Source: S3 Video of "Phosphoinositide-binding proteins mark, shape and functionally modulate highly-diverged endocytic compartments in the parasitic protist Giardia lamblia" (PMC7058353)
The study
The authors examine PIP lipids, the proteins that bind them and clathrin assemblies in the intestinal parasite Giardia lamblia, and test whether interfering with them affects uptake of fluid from outside the cell.

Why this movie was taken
Neomycin, a cationic antibiotic that binds PIP headgroups, preferably PI(4,5)P2, was used to make these lipids less available before uptake tests. This movie belongs to a set of four checking the cells after 0, 2, 7.2 or 15 mM neomycin. Here non-transgenic WB trophozoites (the flagellated, proliferating stage) were treated with 7.2 mM, the dose used in the uptake tests, for 50 min at 37°C. Single panel, greyscale transmitted light (looks like DIC; the mode is not stated for the movie), with no fluorescent marker. The clock printed at top left runs from 15:21:29 to 15:22:22, about 53 s. The scale label at bottom left reads 17.9 µm.

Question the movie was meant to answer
What are the condition and motility of the trophozoites after this neomycin treatment?

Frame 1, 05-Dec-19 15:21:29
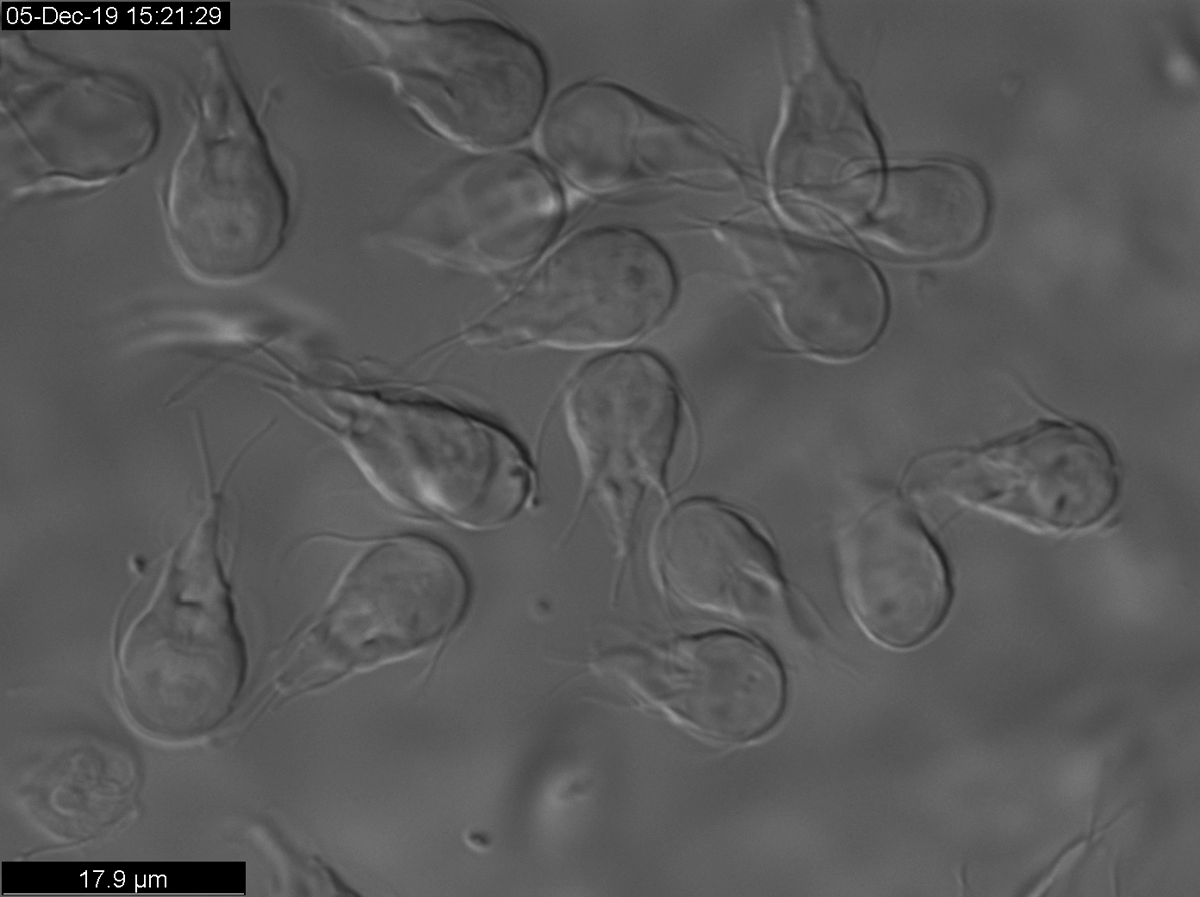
These Giardia trophozoites have kept their basic architecture after about 50 min in 7.2 mM neomycin. Most are still smooth-edged teardrops, with a broad, rounded anterior and a tapering tail from which fine flagella extend. The anterior normally holds two nuclei and the ventral disc, a microtubule-based suction-like organelle that grips the gut lining or glass. Rounded contours inside several anterior ends probably mark the disc, and the short bar across the mid-body of two cells may be the median body, a microtubule store.

Four pairs of flagella normally drive swimming and help the cell attach. Fluid is taken up at peripheral vacuoles beneath the plasma membrane, where PIP lipids recruit binding proteins near clathrin assemblies. Neomycin should mask PIP headgroups, but this label-free image cannot show that binding or report uptake. It tests whether the cells remain fit enough for an uptake defect to be read as something other than general damage.

Most cells have intact outlines without obvious swelling or blebbing. One rounded, granular body near the lower-left edge lacks the teardrop form and may be a dying cell or remnant. A blurred streak behind one large trophozoite may be beating flagella or an out-of-focus cell; motility and attachment need later frames.

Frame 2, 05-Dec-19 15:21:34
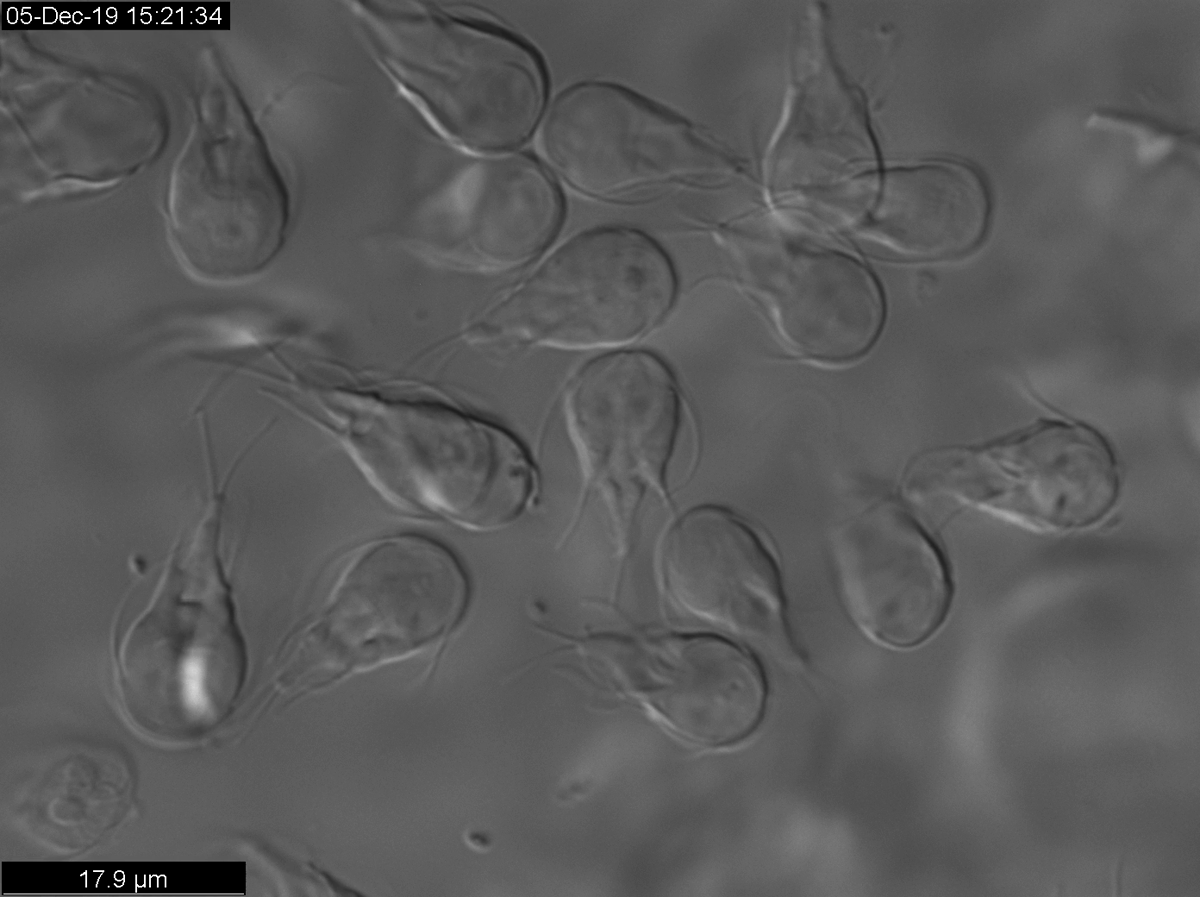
The trophozoites are still active, but most are holding station: their bodies barely shift over these 5 s while several flagella change posture. The teardrop cell near the upper-left corner has swung a flagellum outward, which suggests that dynein-driven bending, and the ATP supply behind it, persists after neomycin. Staying put fits disc-mediated attachment, although crowding or weak propulsion could also hold cells in place.

In the lower-central pair, one cell has shifted about 1.5 µm tailward and the other has a changed tail outline, perhaps from flagellar force, body flexion or contact between them. Flagella visible at the lower-right edge have left view, and blurred bodies have appeared nearby and at the upper right. These are probably trophozoites swimming or drifting above the attached layer.

The streak behind the large trophozoite persists in place, making a passing swimmer less likely than beating flagella or a stationary out-of-focus cell. No new swelling or lysis is evident.

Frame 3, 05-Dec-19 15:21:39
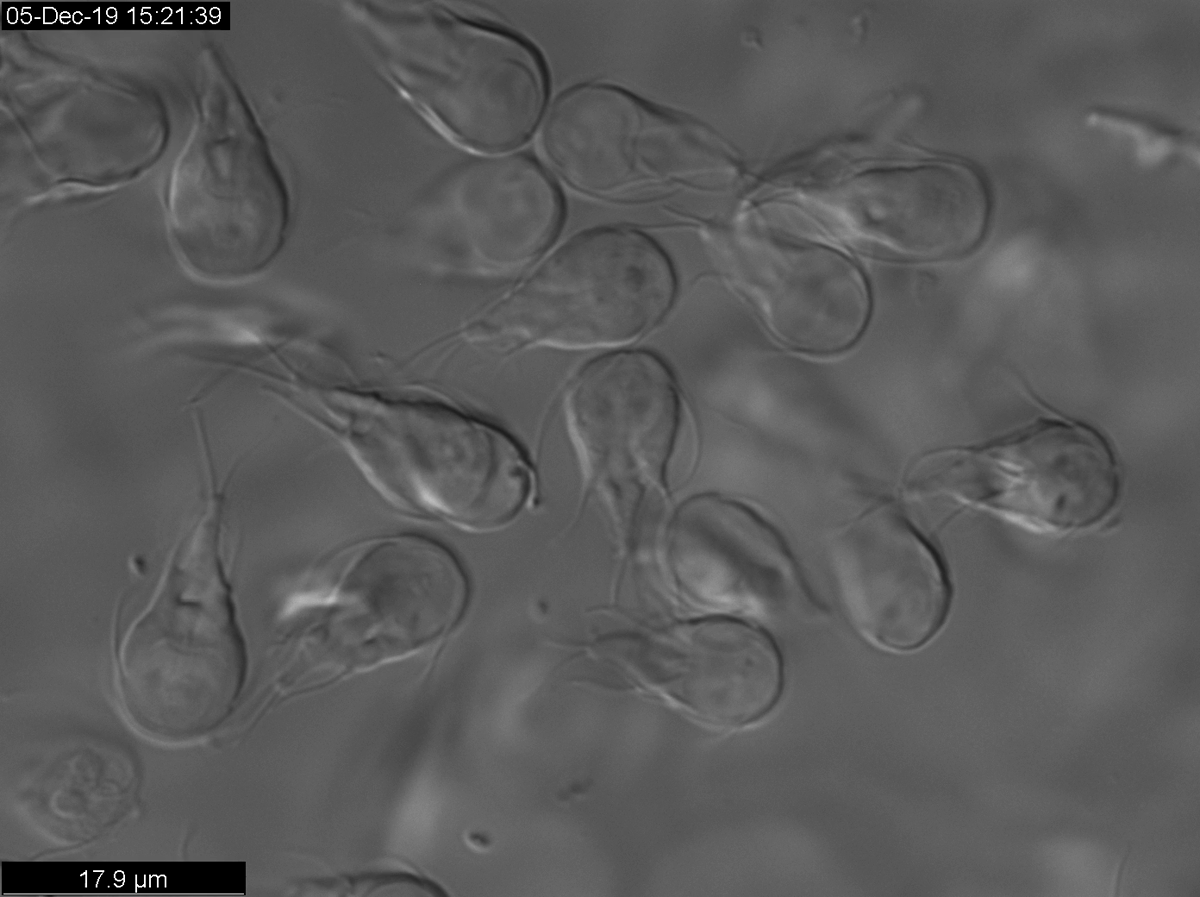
A trophozoite in the upper-right cluster swings its whole body round without yet leaving, so cells treated with neomycin can still reorient. The cell that lay across its neighbours with its tail outward has most likely pivoted by roughly 50–60° within 5 s: its former outline is gone, but a curved anterior rim now lies over the tails of the two cells beneath, and a tail stub projects beside the upper of them. Flagellar force acting on a cell perched on others, with little or no disc grip, would explain so quick a turn, though a second cell landing there cannot be excluded. The lower neighbour shifts about 1 µm, perhaps pushed by the turn, while the upper one does not move.

In the lower-central pair, one cell moves about 1.5 µm headward and the other rocks, swinging its tail. Such small displacements suggest weak or partial attachment, with flagella tugging the body. Most others hold station, consistent with continued anchorage. Blurred bodies have again changed position, strengthening the case for swimmers overhead, though flow could also carry them. Outlines stay smooth, without new blebs or lysis.

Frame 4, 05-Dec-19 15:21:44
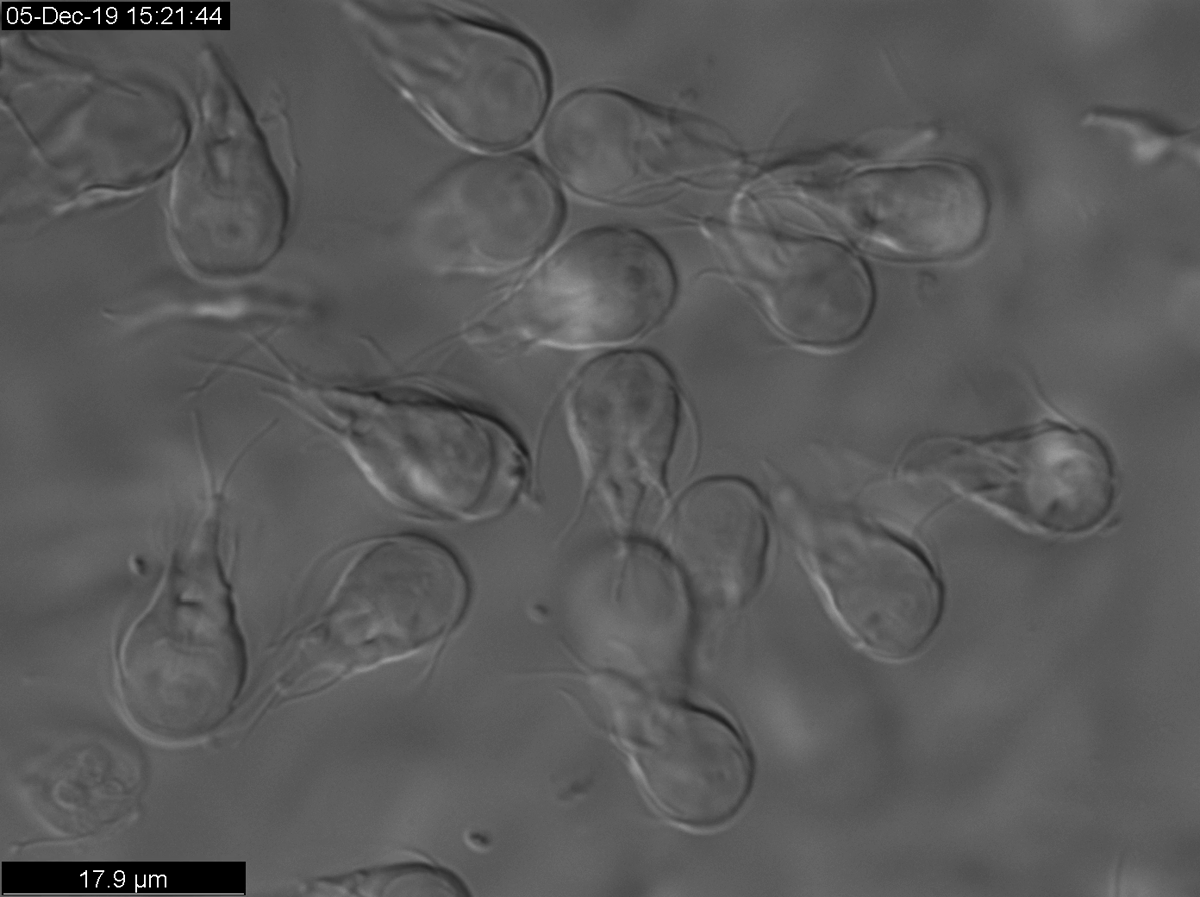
The weakly held trophozoites of the lower-central group are now moving as whole cells. The lower one has shifted about 7 µm and pivoted so that its anterior points further down, while its neighbour has turned or tilted into an upright oval. This supports the earlier inference of partial disc attachment. A blurred, rounded trophozoite has come to lie between and above them, probably a swimmer from the overlying fluid; it may have pushed them, though their own flagella could have done the turning.

To the right, another cell has brought its tail into focus while its anterior moved only about 1 µm, as expected if it rocks about a loosely held anterior. On the lower-left teardrop the two tail flagella hold almost the same posture, but faint multiple lines beside the tail base look like flagella beating during the exposure, probably a ventral or posterolateral pair.

The streak behind the large trophozoite is now a separate, narrow spindle, more like an out-of-focus flattened cell seen edge-on than that cell's beating flagella. Most other cells stay anchored, without new swelling or blebs.

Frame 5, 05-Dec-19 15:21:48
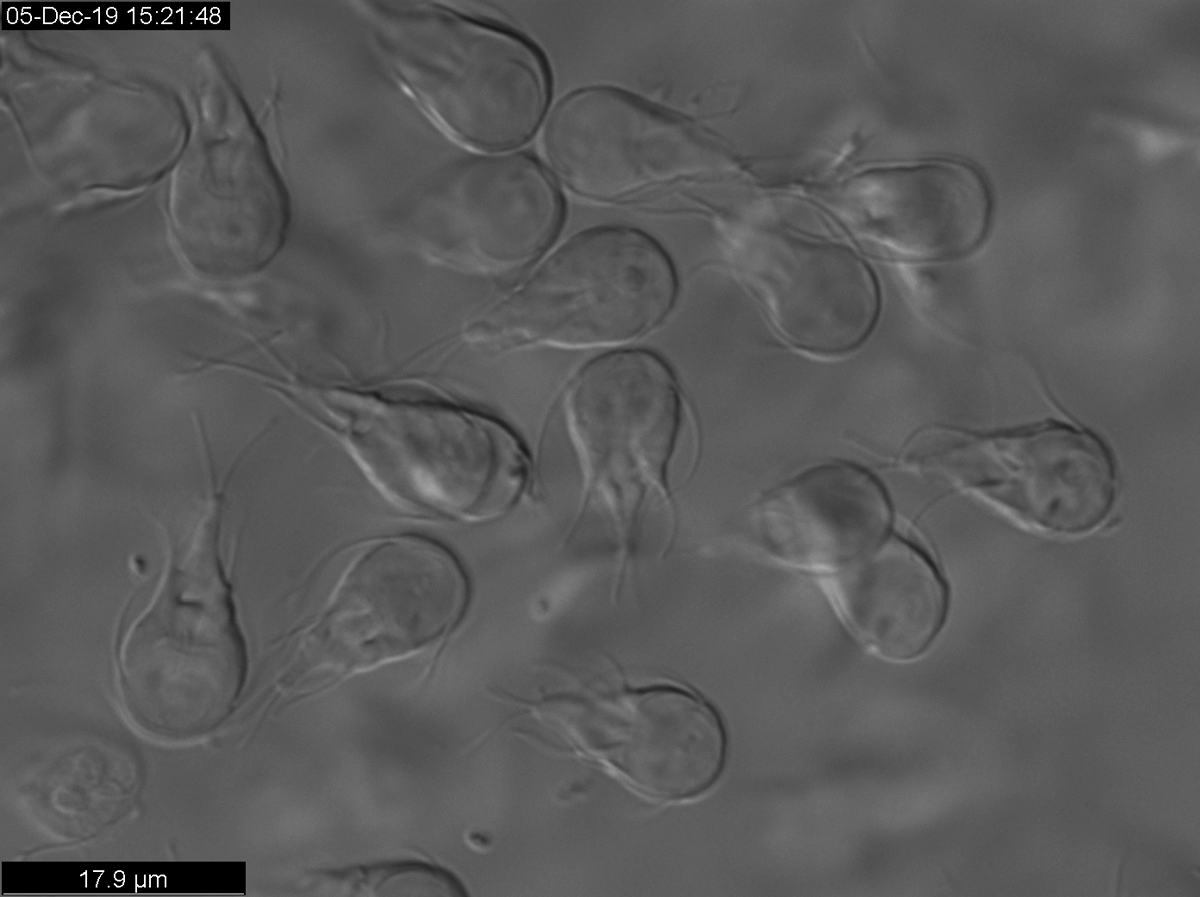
The loosely held group in the lower centre has broken up within about 4 s, with further whole-cell movement after neomycin. The blurred rounded cell and the upright oval have both left their places, and one trophozoite now lies across the tail of the cell to their right. It is probably the oval, moved about 8 µm, though the swimmer could have landed there instead. The lowest cell has shifted roughly 3 µm back toward the group and turned its anterior sideways, its tail flagella fanned out, so it still pivots rather than holding firm.

The cell the swimmer had overlapped, and the one now overlain, keep their anteriors almost fixed, which fits disc grip, although attachment itself is not visible. With its tail uncovered, the first shows several flagella trailing and two paired spots, probably its nuclei.

The spindle behind the large trophozoite has become a diffuse patch, as if that cell rolled or drifted. Attached cells show no new blebs or lysis.

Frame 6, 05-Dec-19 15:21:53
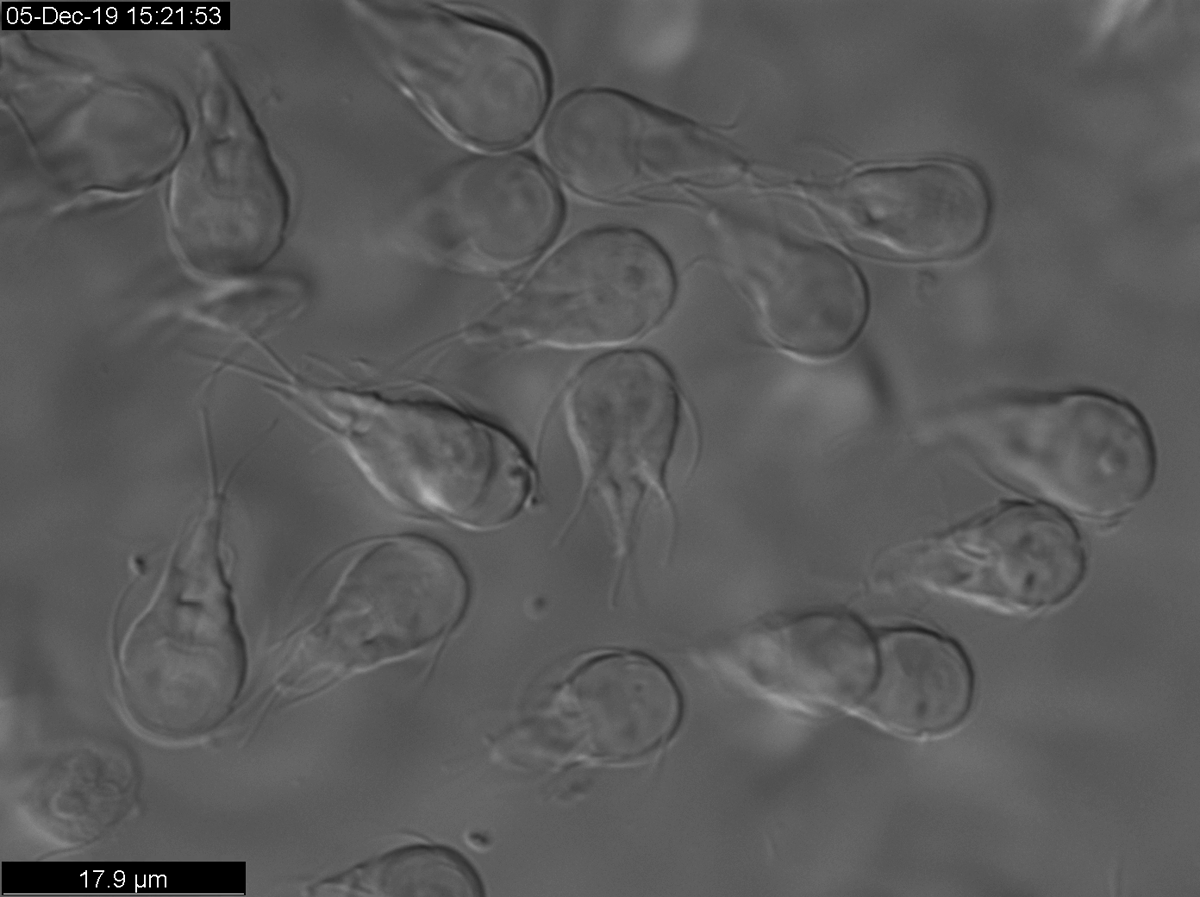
The less firmly held trophozoites on the right are being displaced together, while most of the layer stays anchored. The far-right cell, with two dark anterior spots, has moved about 6 µm, mostly sideways, and a newcomer now lies against its flank. The overlapping pair nearby has shifted some 6–10 µm the same way, its lower member turning as well. That lower member's anterior had barely moved 5 s before, so its brief stillness did not mean lasting disc grip; the mid-layer cell with paired nuclei, by contrast, stays fixed. The newcomer, slightly out of focus with its tail trailing, probably swam in and may have shoved its neighbour. Local flow is possible, but the lowest loose cell moved about 4 µm the opposite way, tipping its tail out of focus, so uniform flow fits poorly.

In the upper-right cluster the trophozoite that had been lying across its neighbours has gone, probably by swimming, although its path falls between frames. The cells beneath it are almost unmoved, so it had been resting on them rather than sharing their hold. The patch behind the large trophozoite is again a narrow spindle, supporting a flattened cell rolling in place. The displaced cells keep smooth outlines, without evident swelling or lysis.

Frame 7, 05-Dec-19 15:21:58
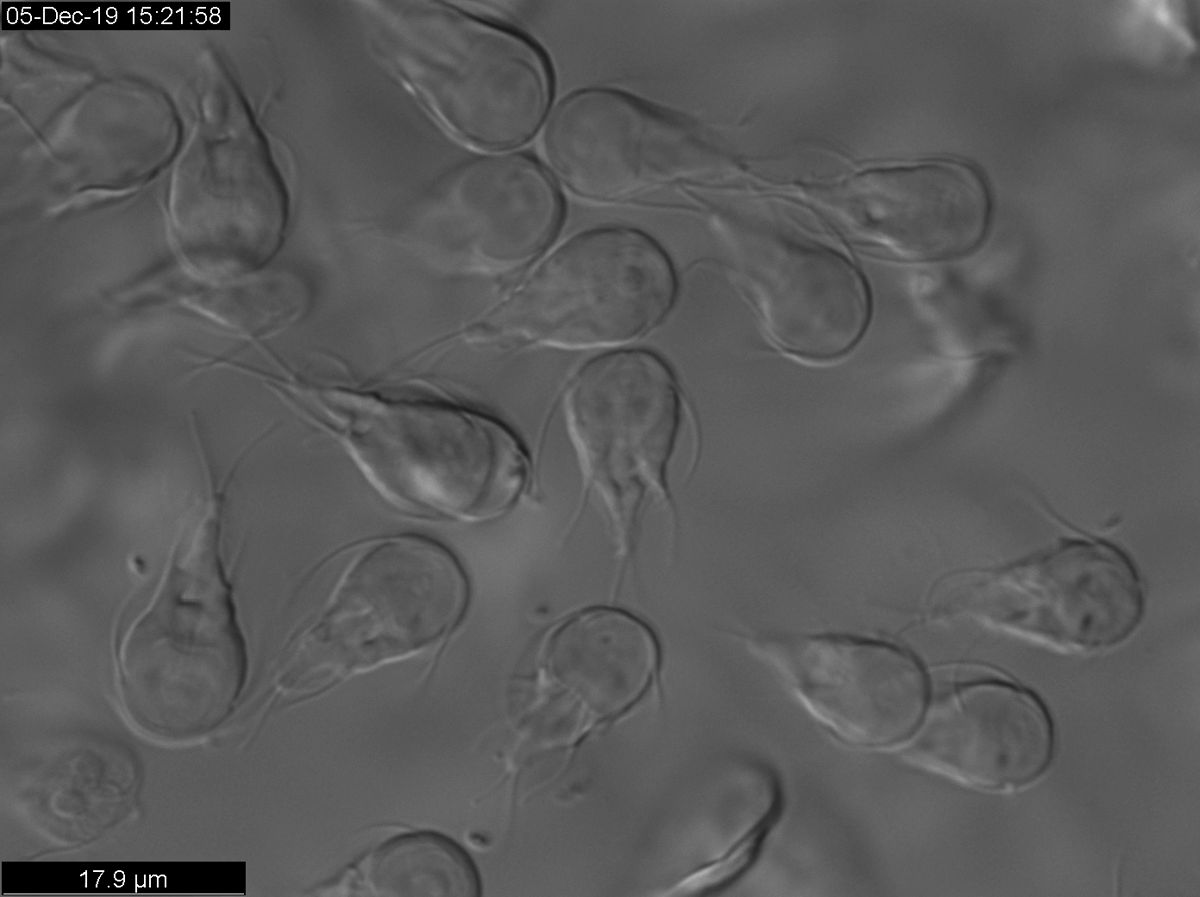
The loosely held trophozoites on the right keep travelling, now mostly headward, while the firmly held majority stays put. The newcomer has left within 5 s, probably by swimming. The cell with two dark spots has shifted about 5 µm in nearly unchanged orientation, and with the newcomer gone a flagellum is again seen projecting from the side of its anterior. The overlapping pair has moved about 4–7 µm the same way and slid partly apart. Such shared movement could be parallel flagellar propulsion, pushing or local flow. The lowest loose cell again moves oppositely, about 4 µm, bringing its tail and splayed flagella back into focus, so it still tilts and pivots.

A trophozoite, apparently seen near edge-on, has arrived at the lower edge, and a blurred body lies below the upper-right cluster; both fit traffic from the overlying fluid. The spindle near the upper-left teardrop now shows a rounded end and tapering tail, strengthening the case for a rolling trophozoite. Cells in focus still show no new swelling or blebs.

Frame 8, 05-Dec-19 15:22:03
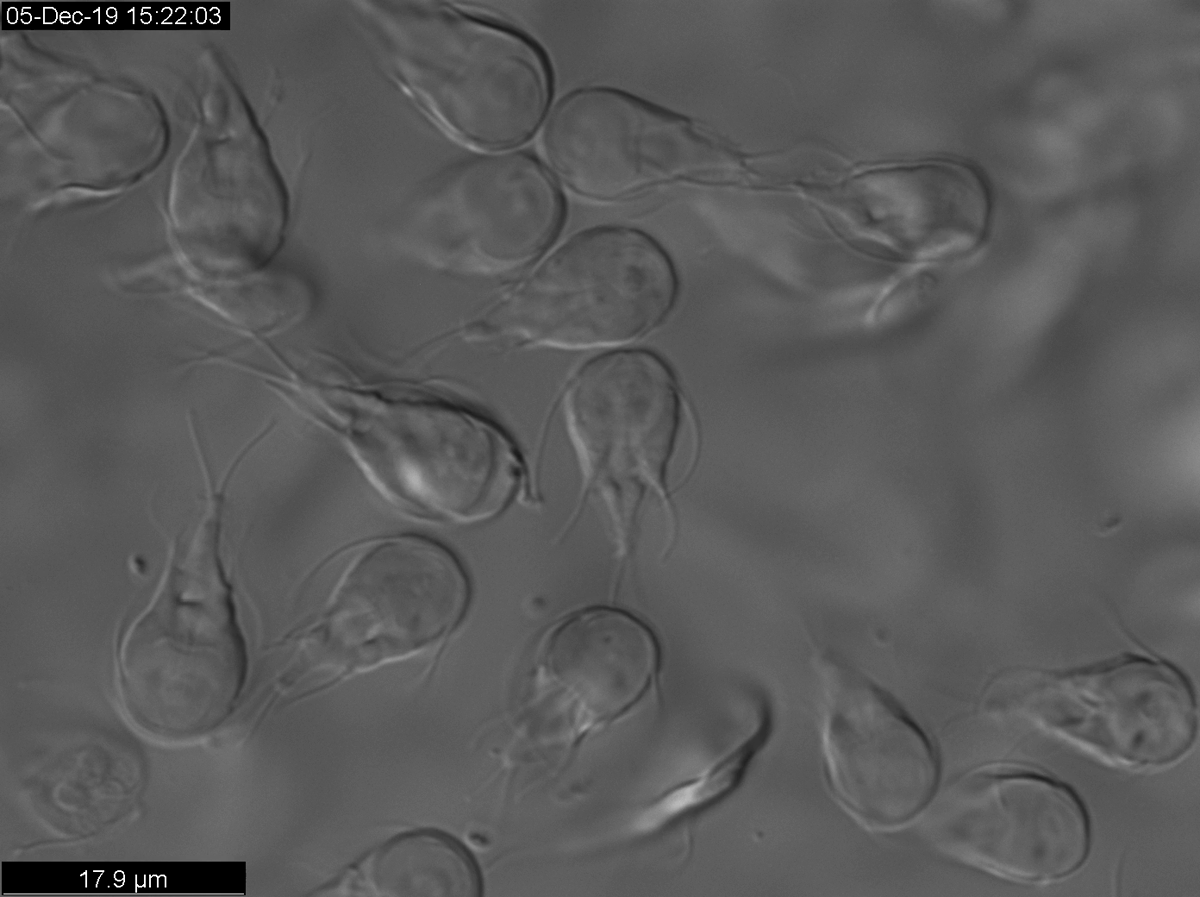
The lower trophozoite of the upper-right cluster has lost its hold after keeping its place almost throughout. Within 5 s its in-focus anterior is replaced by a blurred body with a sharp, folded edge against its neighbour. The cell has probably peeled off and tilted or swum away, perhaps jostled by the swimmer beside it. The neighbour keeps its position, so this is local release rather than failure of the layer's attachment.

On the right, the cell with two dark spots travels about 9–10 µm and the former pair about 5–7 µm, largely sideways to their long axes, with one turning tail-up. Parallel propulsion now fits poorly; a shove or local flow, combined with weak grip, is likelier.

The trophozoite at the lower edge has advanced about 5 µm and turned into a thin, curved profile, as a flattened cell would when rolling while swimming. The formerly pivoting lower-central cell has paused. Flagella still bend on anchored cells, and clearly focused bodies remain unblebbed.

